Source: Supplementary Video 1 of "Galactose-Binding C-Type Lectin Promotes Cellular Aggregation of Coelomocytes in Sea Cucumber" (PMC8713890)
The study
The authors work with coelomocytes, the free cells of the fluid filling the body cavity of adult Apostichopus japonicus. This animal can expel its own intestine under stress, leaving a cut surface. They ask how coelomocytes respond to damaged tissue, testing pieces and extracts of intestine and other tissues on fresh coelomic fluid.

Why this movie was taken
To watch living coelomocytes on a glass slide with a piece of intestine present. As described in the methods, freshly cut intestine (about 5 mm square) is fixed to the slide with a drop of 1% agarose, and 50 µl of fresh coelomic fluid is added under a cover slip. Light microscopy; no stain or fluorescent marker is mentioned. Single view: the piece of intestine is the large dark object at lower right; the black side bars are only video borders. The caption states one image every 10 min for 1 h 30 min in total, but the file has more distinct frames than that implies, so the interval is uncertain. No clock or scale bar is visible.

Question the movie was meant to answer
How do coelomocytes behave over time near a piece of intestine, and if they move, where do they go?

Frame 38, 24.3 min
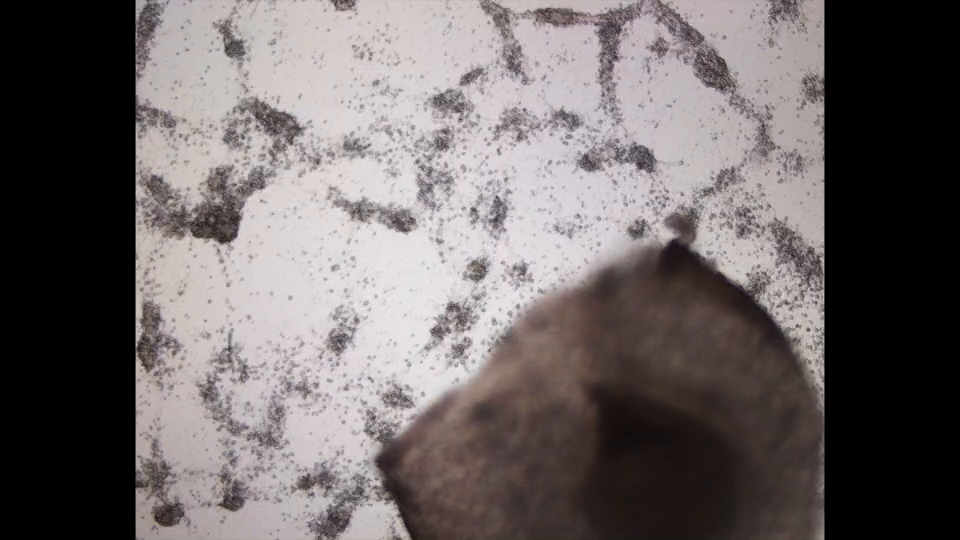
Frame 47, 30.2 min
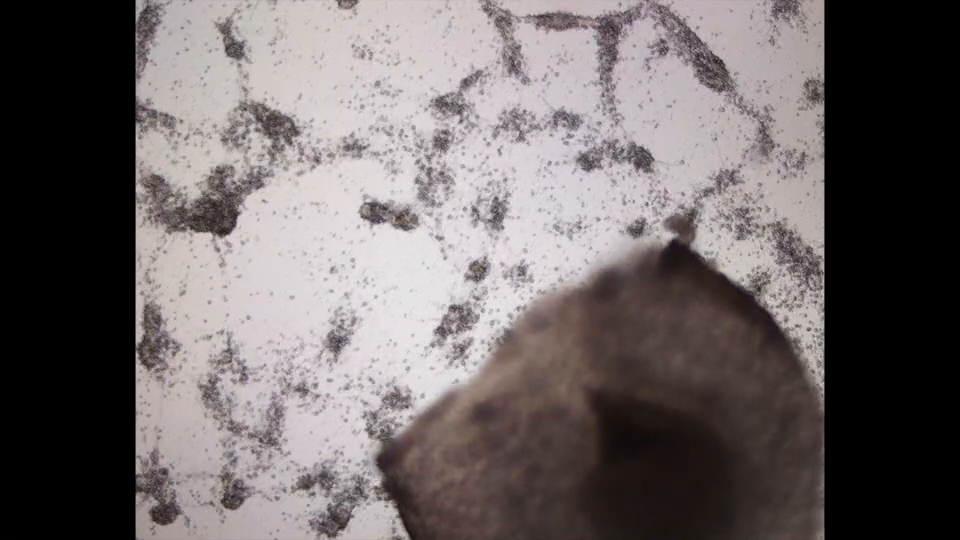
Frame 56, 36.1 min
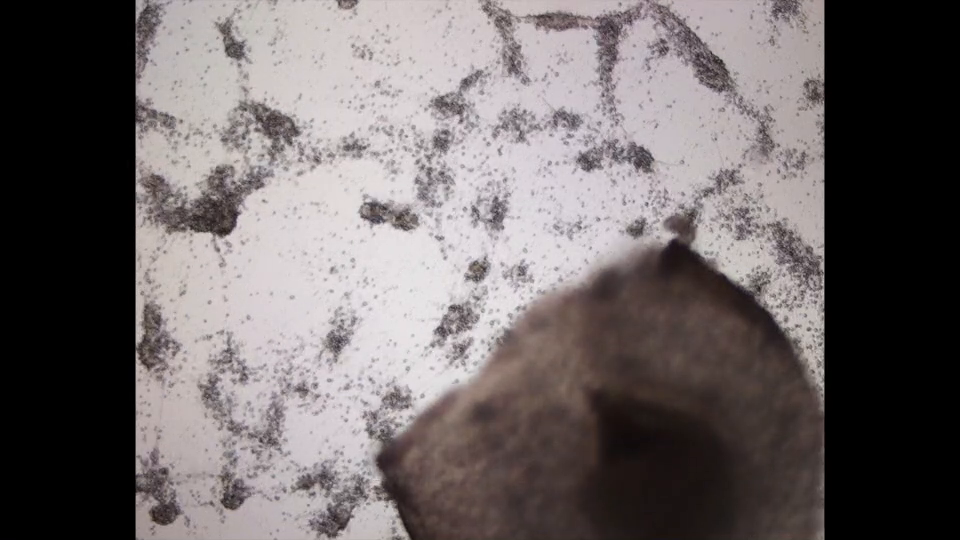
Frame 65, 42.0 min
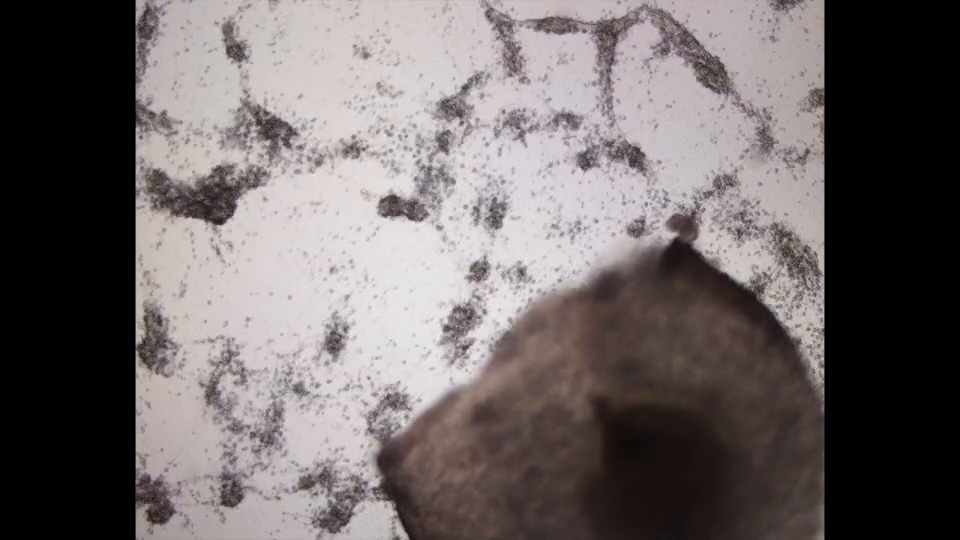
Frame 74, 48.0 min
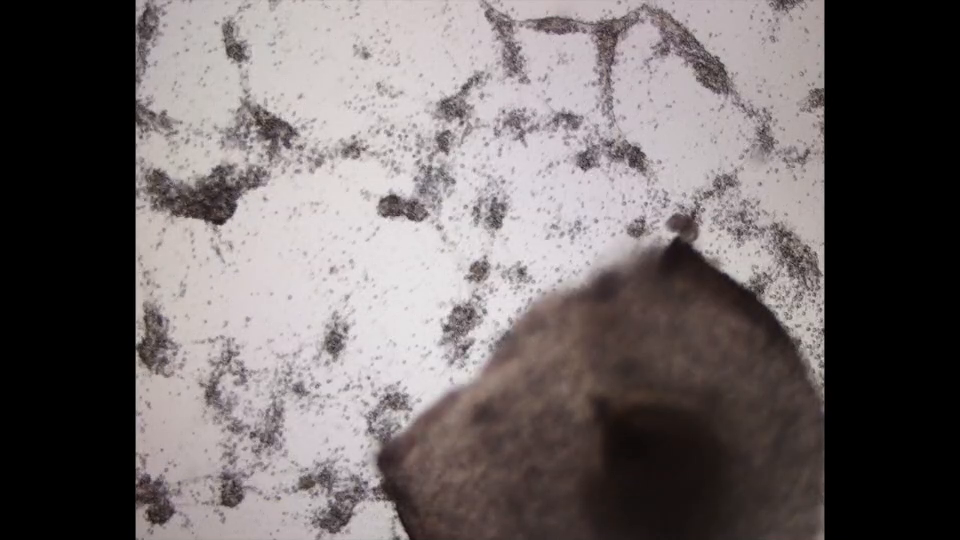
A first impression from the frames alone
A shortening side branch seems to pull the distant main cord sideways and gutward, making a natural force gauge. Seen: the side branch hanging from the T-junction becomes shorter between about 20 and 90 min. Over the same period the junction moves progressively toward the clump at the branch's other end, which is also gutward, and the main cord dips at the junction instead of running straight. The notes describe these cords as tightening but miss this steady sideways displacement. Inference: the branch is the contracting element and the main cord is a tensed beam bent by it, so the junction angles would report relative tensions. It is also gutward movement with a mechanical explanation that needs no attractant.

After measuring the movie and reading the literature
A sagging cell cord straightens beside its branch
In one movie, a cord of sea cucumber coelomocytes slides sideways over the glass while its side branch shortens, but one stretch of cord without a branch moves further than the branch point, so the branch can account for a small local dip but probably not for most of the movement.

The tests that would settle the cause, cutting the branch or blocking contraction, cannot be run on this file, and only one cord in one movie exists. What follows separates what is seen from what is guessed.

When sea cucumber coelomic fluid meets gut on a slide, its free cells gather into clumps joined by cords. The first reader saw one cord shift sideways where a side branch joins it, and proposed that the shortening branch bends the tensed cord like a force gauge.

The movement is real. The file holds about 15 distinct pictures. From frame 37 to 138 the junction moves about 43 pixels gutward, while 21 of 42 single cells that could be followed move a median of one pixel and four inside the adjacent loop at most one; a few others shift by up to nine. The branch roughly halves, with both ends converging: the clump edge rises 20 pixels away from the gut.

The proposed cause is only partly supported. The cord was an arch, not a beam. In the seven images where it can be traced, the junction moves 21-22 pixels but the branch-free arch up to 30; 68-71 of 242 columns outrun the junction by at least two pixels, all on the right side. Length over chord falls from 1.088 to 1.035. The largest junction step coincides with a sudden drop of the arch peak, perhaps the loss of a hold beyond the field. Later one strand near the gut disappears and its node rises about 17 pixels while the arch flattens. These fit a slack cord shortening and straightening.

Straightening alone is not enough. A dip toward the branch is present in seven of seven images; tension along the cord should lift it, yet the junction keeps descending. Some lateral pull there is likely. But the dip does not deepen while the branch halves, and kink fits disagree, so no tension ratio can be read. Crawling of cells along the branch cannot be told from contraction.

Movement is not generally gutward: the upper-left mass goes the other way, as the paper says of most cells. Figure 2 shows this branch with an arrowhead at two times but reads it as cells moving to aggregates. Its time labels conflict with the video legend, so speeds are unsafe. Lateral pulling and kinking in contracting platelet clots is established; endothelial networks need contractility. What remains new is one measured coelomocyte cord, a modest new case of a known kind.

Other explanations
1) The branch contracts and is the main driver bending a tensed cord (the reader's claim), about 20%. For: dip of the correct sign in 7 of 7 images; both branch ends converge; the junction descends although it is a dip. Against: largest motion is about 36 px to the side of the branch; the dip does not deepen as the branch halves; the cord was an arch, not a straight beam.
2) Cells crawl along the branch so clump and cord merge (zippering), without the branch being a contractile element, about 15%. For: the paper says cells must crawl and PFA-fixed cells do not aggregate. Against: does not explain the far arch. Cannot be separated from contraction for the branch itself.
3) Fluid flow, gut movement or cover-slip settling, about 5%. For: gut outline changes and focus softens late. Against: adjacent loop cells stay within 1 px.
4) Gut attraction, unlikely: upper-left mass centroid moved from y 179 to 121, away from gut (not monotonic, 107 in fr 131, and mass leaves the field, so approximate); the clump also moved away from the gut.
5) Drift or decoding artefact: rejected.

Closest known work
Nearest: PMC5668372 (opened passages): platelets pull fibrin fibres lengthwise and transversely, kink and shorten them with actomyosin, and clusters merge. Same: lateral pulling, kinks and clustering in a contracting clot. Differs: single cells on fibrin at micrometre scale.
PMC6327038 (opened passages): endothelial network assembly requires actomyosin contractility, with force carried through matrix. Differs: vertebrate cells and matrix, hours.
PMC6451355 (opened passages): sea urchin coelomocyte clotting with cytoskeletal reorganisation; no cord mechanics.
PMC8713890 (source, opened): pictures this cord, no mechanics.
Left as new: one measured example of a coelomocyte-built cord straightening over a few hundred micrometres with a persistent dip at its branch. My title/abstract searches of open papers found no such measurement.

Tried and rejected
Grid-window registration: weak before frame 28 (often below 0.4) and caught moving clumps. Dynamic-programming centreline: wandered into the branch, replaced by the upper edge. Kinks before fr 83 (12 -> 42 deg): arch clipped at image top. A check values at x=565 in fr 131 and 138 are specks above the cord. Branch width at y=80 (17 -> 31 px): confounded because the junction approaches that row. Rates: conflicting clocks. My first view that straightening alone suffices: narrowed, because the junction dip persists in 7 of 7 images.

